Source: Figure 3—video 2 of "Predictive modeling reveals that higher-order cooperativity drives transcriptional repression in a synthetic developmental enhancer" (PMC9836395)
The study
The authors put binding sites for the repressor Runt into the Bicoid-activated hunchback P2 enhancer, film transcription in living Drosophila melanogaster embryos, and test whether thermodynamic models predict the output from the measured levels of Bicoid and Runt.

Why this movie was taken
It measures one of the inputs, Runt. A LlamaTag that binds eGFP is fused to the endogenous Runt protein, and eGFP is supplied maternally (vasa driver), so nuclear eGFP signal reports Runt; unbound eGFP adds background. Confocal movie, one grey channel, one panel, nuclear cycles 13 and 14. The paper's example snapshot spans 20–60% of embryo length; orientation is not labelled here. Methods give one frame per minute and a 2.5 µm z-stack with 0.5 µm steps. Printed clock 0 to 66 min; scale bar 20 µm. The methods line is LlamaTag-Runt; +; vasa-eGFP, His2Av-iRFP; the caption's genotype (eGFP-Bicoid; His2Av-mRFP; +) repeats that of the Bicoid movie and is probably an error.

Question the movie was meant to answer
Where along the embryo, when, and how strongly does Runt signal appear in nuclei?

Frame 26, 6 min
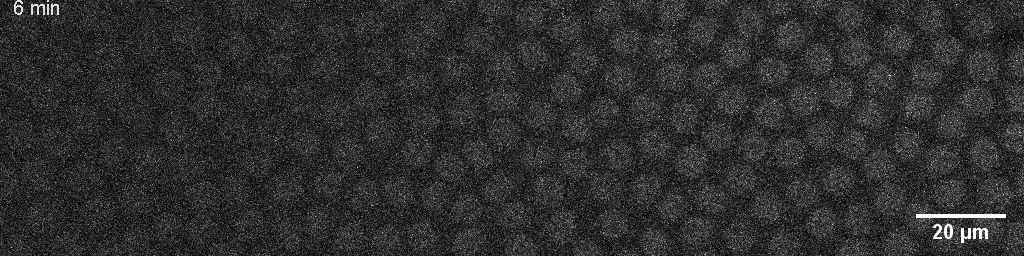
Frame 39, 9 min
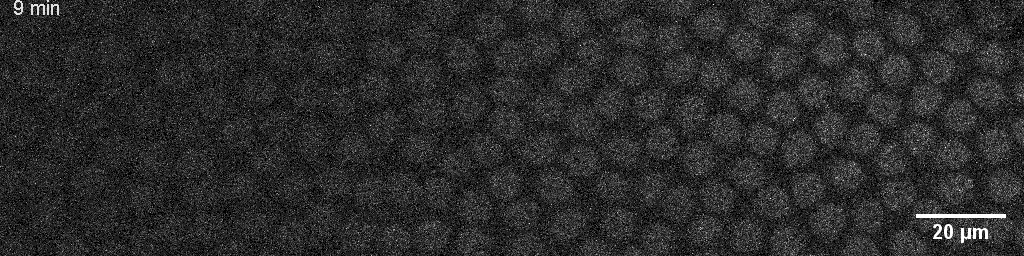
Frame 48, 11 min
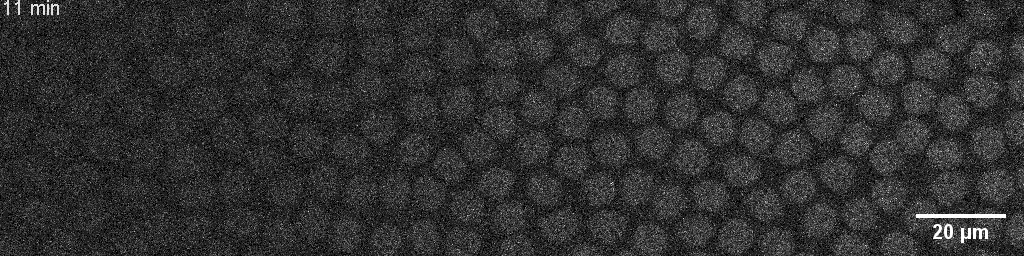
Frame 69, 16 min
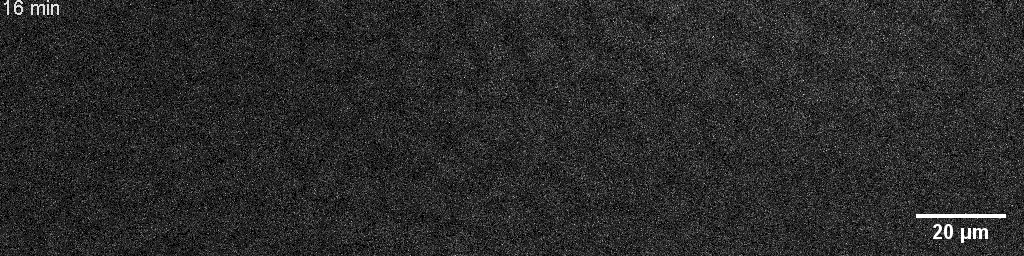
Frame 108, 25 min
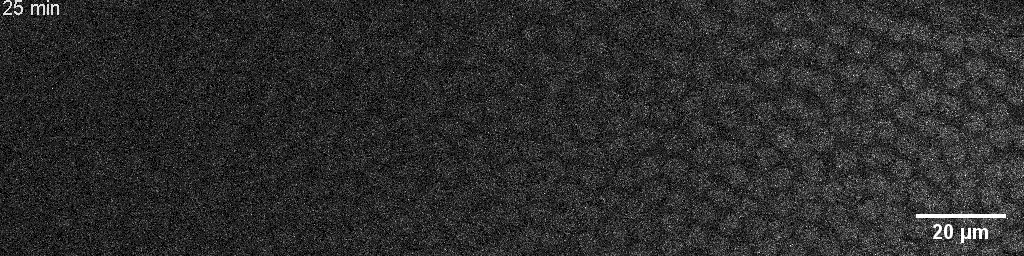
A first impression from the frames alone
Late Runt-free nuclei suggest that faint dim-end nuclei of cycle 13 carried real Runt. Faint nuclei are recognisable well into the dim half at 5-13 min, beyond the place where the first stripe later forms. In cycle 14 visible nuclei do not reach as far, and by about 50 min that region shows no nuclear contrast at all. Free eGFP should enter nuclei there at all times, so the late region works as an in-movie near-zero-Runt reference. This suggests that low Runt initially extended further toward the probable anterior and that the boundary retreated across the mitosis and again at 36-44 min. The early faint contrast would then not be free eGFP alone, and the repressor input would be underestimated where Bicoid is probably high. Nuclear size, eGFP bleaching and focus may have changed as well.

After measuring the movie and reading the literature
Faint early nuclear glow vanishes before Runt stripes
In one filmed fly embryo, nuclei at the dim end glow faintly in cycle 13 and lose that glow during cycle 14 while the surrounding cytoplasm stays almost as bright; whether the early glow is the Runt repressor or unbound green protein remains undecided.

The tests that would decide this, a vasa-eGFP embryo without tagged Runt and the histone channel, are not available. The nearest proxy, an embryo with untagged Runt and the eGFP fusion MCP-eGFP, came out against a Runt-specific reading: its nuclei are also faintly bright in cycle 13 and fade in late cycle 14.

What is seen is solid for one embryo. The recording is close to photon counting, so brightness can be put in photons per pixel. With nuclei defined in a neighbouring minute, far-left nuclei exceeded cytoplasm by 0.114 in cycle 13, 0.081 at 33-37 min, 0.028 at 45-49 min and 0.005 at 61-66 min. Mitotic frames give 0.010-0.023 and late stripe nuclei 0.79-0.98. Contrast was near its cycle-13 plateau at 10 of 10 time points from 6 to 15 min, and at most 0.24 of its cycle-14 plateau at 8 of 8 from 59 to 66 min; it was erratic in between. Cycle-14 nuclei are weaker, not absent, so this is a fade and no moving boundary is shown.

The first reader's logic has one real support. Cytoplasm falls about 5% while the nuclear excess falls about 95%. If free eGFP always partitioned the same way over a constant background, eGFP loss could not explain that. Neither assumption is measured.

Several results cut the other way. The cycle-13 excess is graded along the dim side, but the untagged movie is graded too, the gradient is shallower without segmentation, and there is some shading. The far-left signal rises faster after mitosis than the Runt-rich side, 54% against 33% of plateau at 2-3 min, as free protein would. Fits do not fix the baseline. Bicoid dim-end contrast also declines in cycle 14, though it stays detectable.

The source paper already subtracts unbound eGFP, and Figure 3E plots clearly non-zero Runt at 20% length in early cycle 14. The claim of an underestimated anterior repressor is therefore unsupported, though the stated 0-100 AU range leaves the paper's own scaling unclear. The late loss of contrast was not found in the parts read.

Verdict: observation confirmed in 1 of 1 tagged movies; cause undecided. I put 55% on some real early Runt left of the stripe, 40% on it dominating the far left, and 45% on changing free-eGFP partition dominating there.

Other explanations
A. Free eGFP is mildly enriched in nuclei early and its partition approaches 1 in late cycle 14 (45% as the main cause at the far left). For: the MCP-eGFP fade and gradient; the fast early rise; a modest early ratio of 1.28. Against: MCP-eGFP differs from free eGFP (different protein, whether it has a nuclear signal not checked, deeper stack, and its total signal falls from about 45 to 25 grey); the paper subtracts free eGFP as a background. Not excluded.

B. Bleaching or degradation of eGFP with constant partition (5%). For: the MCP-eGFP decline. Against: far-left cytoplasm falls only from 0.41 to 0.39. It survives if most cytoplasmic signal is non-eGFP background.

C. Focus, depth, curvature or nuclear shape (10%). For: a 2.5 um stack, no histone channel, some left-right shading. Against: stripe nuclei are sharp in the same frames; two filter sizes agree late (0.005 and 0.004). eGFP-Bicoid dim-end contrast is still 1.35 at 54 min, but it falls from 2.45 at 23 min, so some loss of contrast in cycle 14 also occurs there; its stack is not matched.

D. Noise, compression or display scaling (under 3%). Against: the neighbour-frame measurement, mitosis null and stripe positive control.

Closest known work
PMC9836395 (opened): nearest. Same strain; plots a graded Runt profile with a non-zero anterior end in early nc14, subtracts free eGFP, and mentions late stripes. Left as new: the measured loss of dim-end nuclear contrast by 59-66 min with steady cytoplasm, in one embryo, and its possible use as a baseline.

PMC4712844 (only matching passages opened): Run and Capicua sites restrict otd to the presumptive head, citing Chen et al. 2012 and Lohr et al. 2009. It agrees with Runt acting at an anterior boundary; no live Runt measurement.

PMC5633203 (listing only): dynamic pair-rule patterning; not opened.

PMC11381920 (listing only): a broad weak BMP signal refines to a narrow peak; different molecule, not opened.

Bothma et al. 2018 was not returned by three searches and was not opened. That it treats the free-eGFP ratio as constant is from memory, a lead only.

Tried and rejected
- Raw grey means as a measure of eGFP loss: rejected because frame level alternates by about 4 grey; replaced by the photon-count model.
- Neighbour-frame segmentation without drift correction: faint excesses are likely lower bounds, and gradients may be steepened.
- Exponential fit of the dim tail: ran to its bound.
- MCP-eGFP amounts: the high-minus-low difference still reads 2.5-3.8 grey late and is not zero in mitosis, so it is contaminated. DoG signal at transcription spots is positive and falls from 1.3-1.8 to 0.34, but spot filling may add to it. Only the qualitative fade, also visible by eye, is used.
- A moving boundary across mitosis: not shown; the left bins fade.
- My first argument that a gradient must mean Runt: withdrawn, because the untagged movie is also graded.

